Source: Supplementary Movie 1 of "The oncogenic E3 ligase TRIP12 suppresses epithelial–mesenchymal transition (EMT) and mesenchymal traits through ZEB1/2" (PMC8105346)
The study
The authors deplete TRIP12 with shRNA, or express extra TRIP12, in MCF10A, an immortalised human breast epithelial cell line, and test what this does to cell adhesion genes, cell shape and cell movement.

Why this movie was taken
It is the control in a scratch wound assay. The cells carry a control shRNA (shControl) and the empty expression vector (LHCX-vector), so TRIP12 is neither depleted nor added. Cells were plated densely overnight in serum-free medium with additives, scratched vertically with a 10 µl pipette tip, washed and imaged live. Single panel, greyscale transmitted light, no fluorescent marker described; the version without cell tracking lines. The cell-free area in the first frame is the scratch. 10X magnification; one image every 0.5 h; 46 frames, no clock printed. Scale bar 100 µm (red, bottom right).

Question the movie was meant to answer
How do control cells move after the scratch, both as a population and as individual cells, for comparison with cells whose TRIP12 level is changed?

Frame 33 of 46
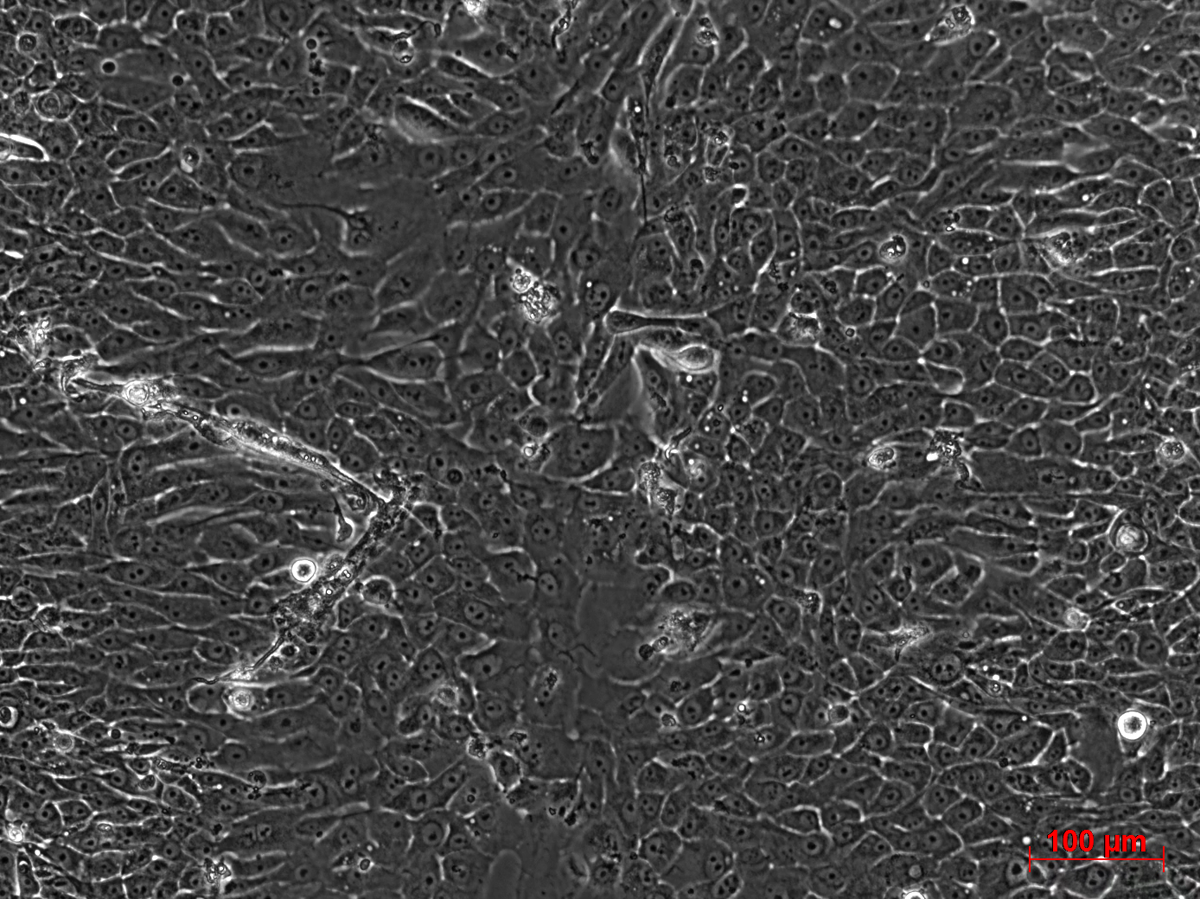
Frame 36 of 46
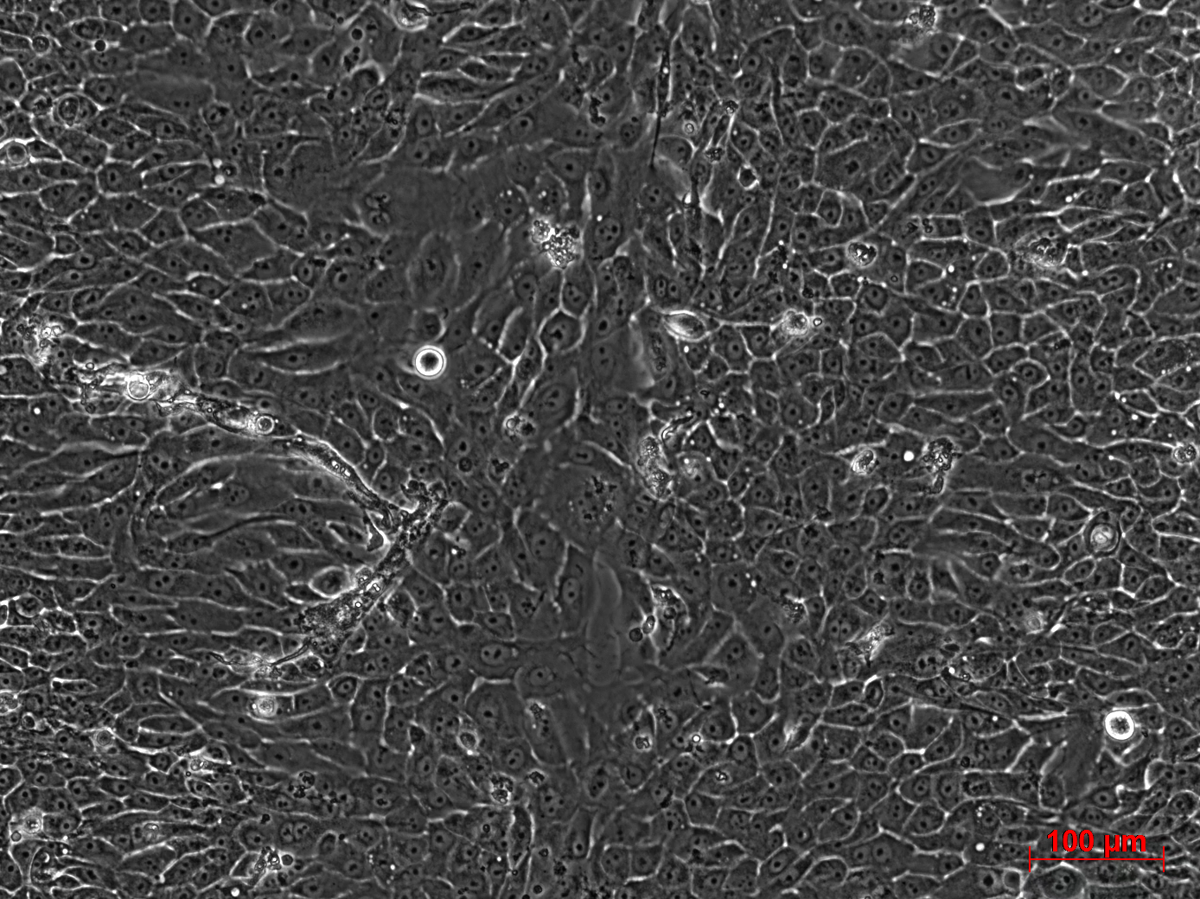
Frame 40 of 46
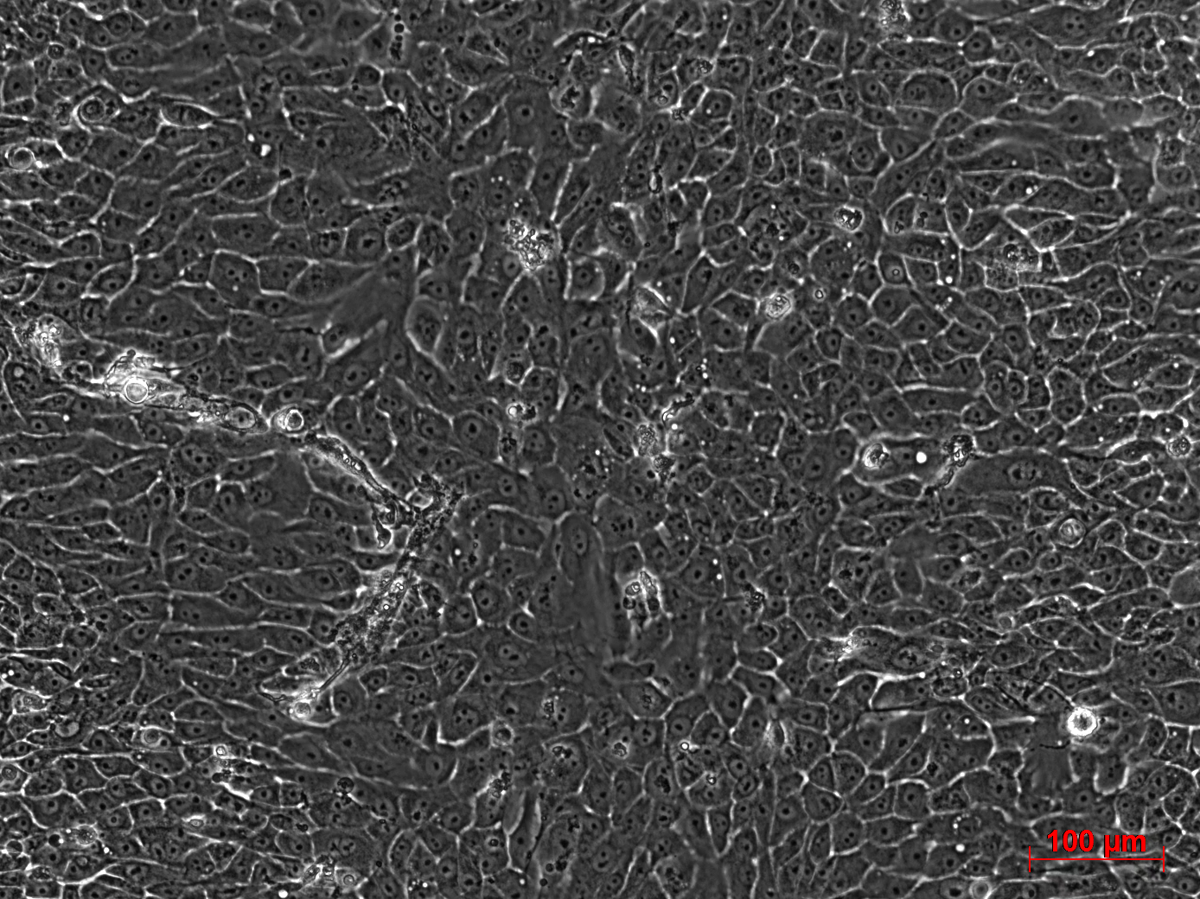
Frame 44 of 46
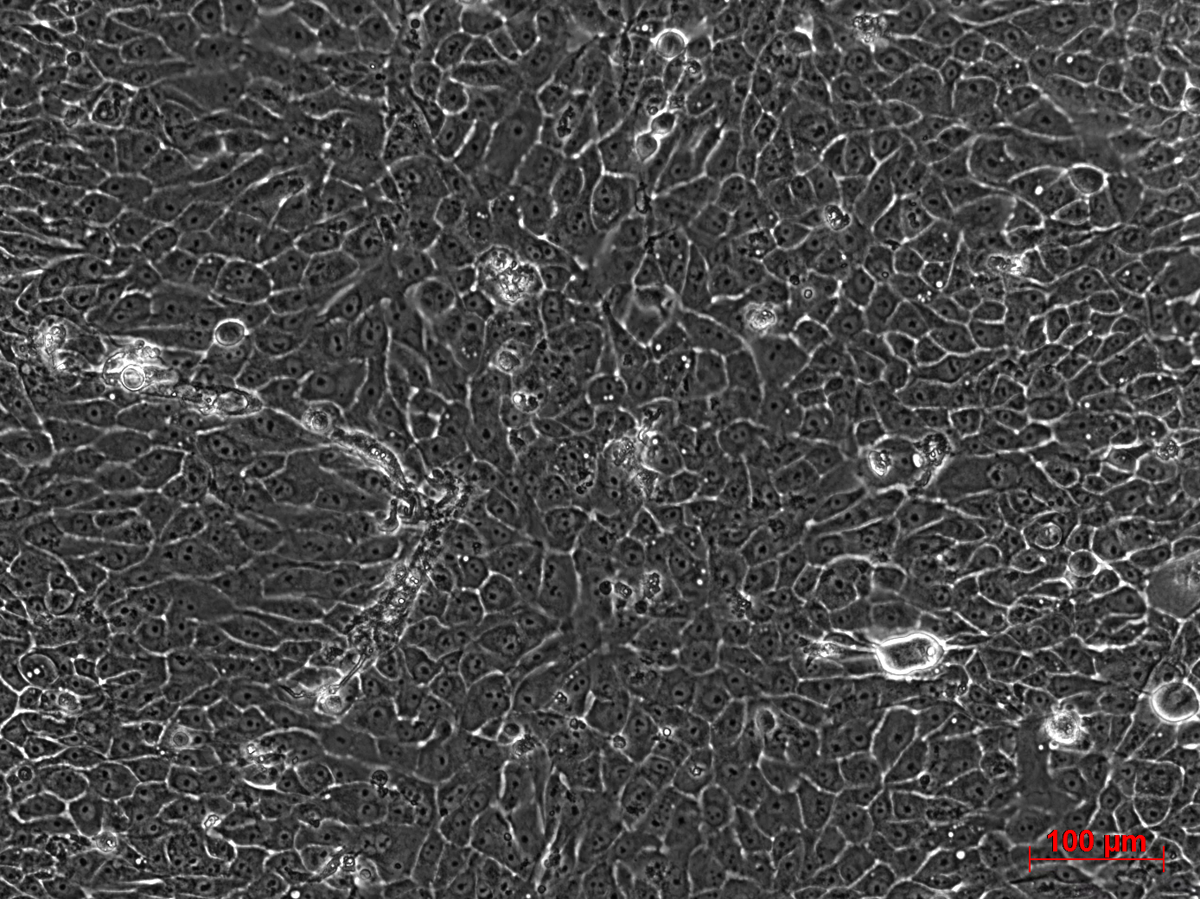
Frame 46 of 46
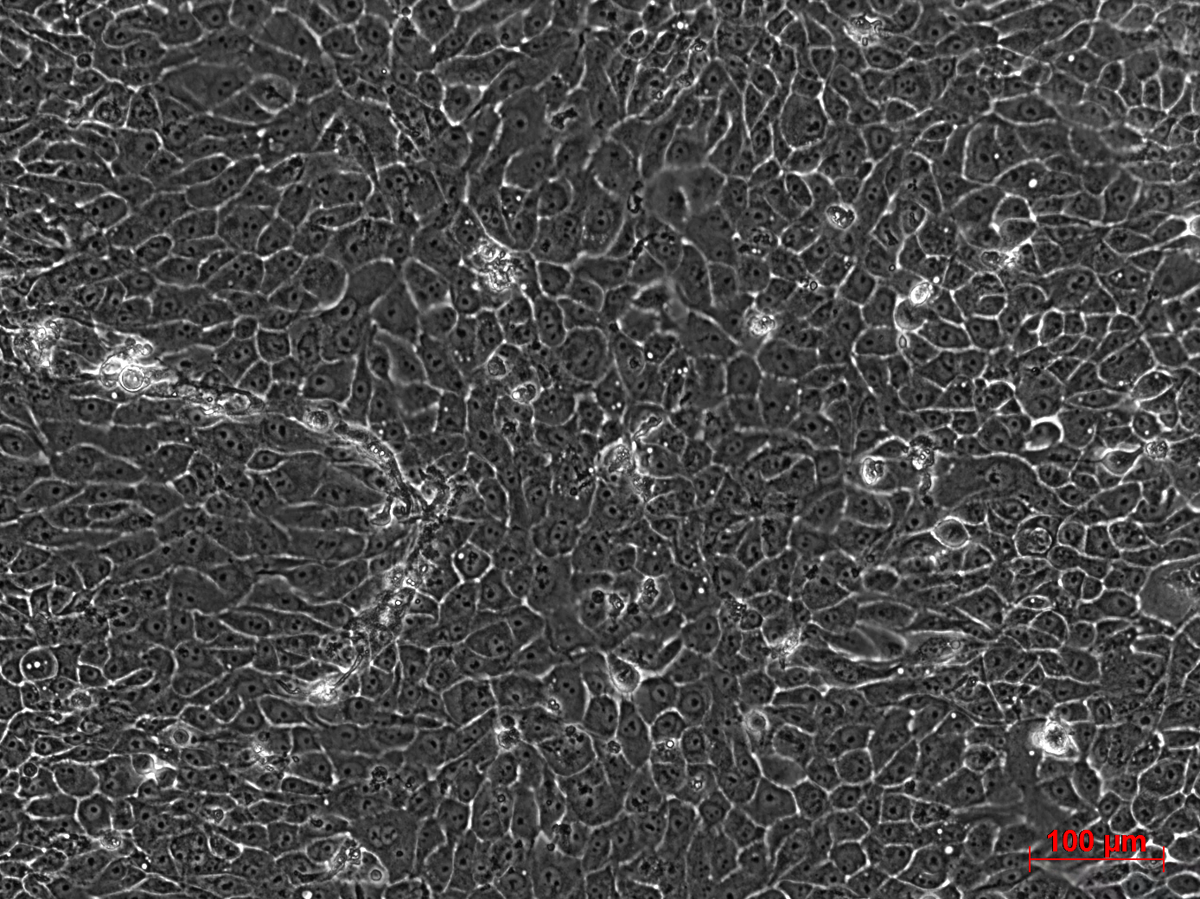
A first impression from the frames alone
After closure the upper join appears to be pushed back, with one sheet displacing the other. Seen: the clump is carried toward and then along the join until about frame 36. It then reverses and travels about 40-45 µm back toward the sheet it came from by frame 46. Clumps on the wedge side move about 20-30 µm in the same direction, while the strand's apex moves slightly the opposite way, so uniform stage drift cannot explain it. Established: colliding epithelial sheets can move their shared boundary when density or mechanical state differs. Inference: the wedge-side sheet may keep pushing after contact, so the join is not a symmetrical stop line. The notes mention only slight drift away from the join.

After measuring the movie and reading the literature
Healed seam locally springs back, beside sparse patch
After two sheets of breast cells met, one stretch of the seam about 0.2 mm across turned round and went back some 30-40 µm towards a thinly populated patch, while the rest of that seam did not turn.

No test of cause can be run on these unlabelled movies, and the strong event was seen once. Within that limit, the reversal itself is solid.

A granular clump rides in with the left sheet, reaches x 556 at frame 36 and goes back to x 500 at frame 46, about 41 µm. It does not roll: tissue around it moves the same way by medians of 18-35 µm, and two neighbouring cells followed by eye move with it. The stage did not drift: the strand's apex and the left sheet farther back move the opposite way. In all, 41 of 525 sampled points near the join reverse, all leftward and in one block about 180 x 155 µm across; the result holds for turn frames 34 to 37.

The first reader's stronger idea, that one sheet displaces the other, is only partly supported. The lower seam does not reverse, and the right-hand clumps are simply still converging. The upper seam had first swung 20-35 µm to the right; by frame 46 it is only 4-19 µm left of where contact was made. This is mainly overshoot and return.

Cells return towards a patch of flat, spread cells. At frame 36 I counted, by eye and unblinded, about 8 nuclei there against 20-23 in an equal box on the right; by frame 46 the numbers are about 13-16 and 16. Edge energy in the patch rises from 4.2 to 7.5 while its surroundings change little. I therefore favour local filling of a sparse zone. Three results go against it or weaken it. The automatic counter saw no contrast and correlated the wrong way, though it invents cells in the empty patch. The patch was already sparse while the seam still moved right, so crowding does not explain the timing; elastic recoil after the last gap closed fits that better. And Movie 3, the other closed field, has at most 2 of 525 strict reversals; its weaker ones, up to 30 of 525 at a lower threshold, go right, towards a slightly sparser side. Movie 4's 7 of 525 lie by an open gap.

The source paper does not discuss the seam after closure in the passages read; Figs 4 and 5 stop at mid-closure, and the upper tracks in Movie 5 stop before the return. PMC9276766 already shows identical sheets, MCF10A included, shifting or fluctuating at their boundary, from dense to sparse, then stopping. What is left is a small local case with low interest.

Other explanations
1. Elastic or contractile recoil after the last upper gap zipped shut (about 20%). For: overshoot and return in both x and y, and timing, since the sparse patch existed before the turn. Against: not separable without force data; needs no link to the patch, which fills at the same time.
2. Whole-sheet displacement, right over left (about 15%). For: band y 210-370, f39-42, left 0.5-2 px/frame, right -3 to -5. Against: 41 reversing points are confined to one block, far left cells still advance, net seam shift only 4-19 µm.
3. Ordinary swirl or fluctuation in a slowing monolayer (about 14%). For: one strong event; Movie 3 shows weaker reversals of the other sign. Against: contiguous block, one sign, stable over turn frames 34-37.
4. Clump rolling or stage drift (about 1%): contradicted by neighbour motion and by opposite motion elsewhere.

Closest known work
PMC9276766 (opened, passages), Nat Commun 2022, is the nearest. Same: colliding, genetically identical epithelial sheets shift their boundary from dense to sparse, then stop; matched sheets show boundary fluctuation with little average drift and velocity reversal near the boundary soon after collision; homotypic MCF10A behaved similarly. Left as new: only that a 180 x 155 µm stretch of a scratch seam overshoots and returns next to a local sparse patch, seen once.
PMC10354467 (not opened; abstract): continuum models of sheet collision, one with movement along population pressure gradients. PMC7757824 (not opened; abstract): vertex model of two colliding monolayers of different cells. PMC9276766 also cites deformation and traction waves long after collision; that paper was not found.

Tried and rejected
Full-resolution PIV over three movies gave no output; redone with FFT PIV. Automatic cell counting by dark minima: false cells in the empty patch, and result against my reading. Low-texture area: threshold captured too little, and not monotonic. Automatic join finding by velocity split: unstable, 144 to 912 px. Fixed turn frame f36 in Movie 3 was unfair to a later closure; scanning turn frames found weaker, opposite reversals. Early PIV steps before f31 saturate at the 16 px search limit and were not used for the reversal. Clump rolling and uniform drift rejected.

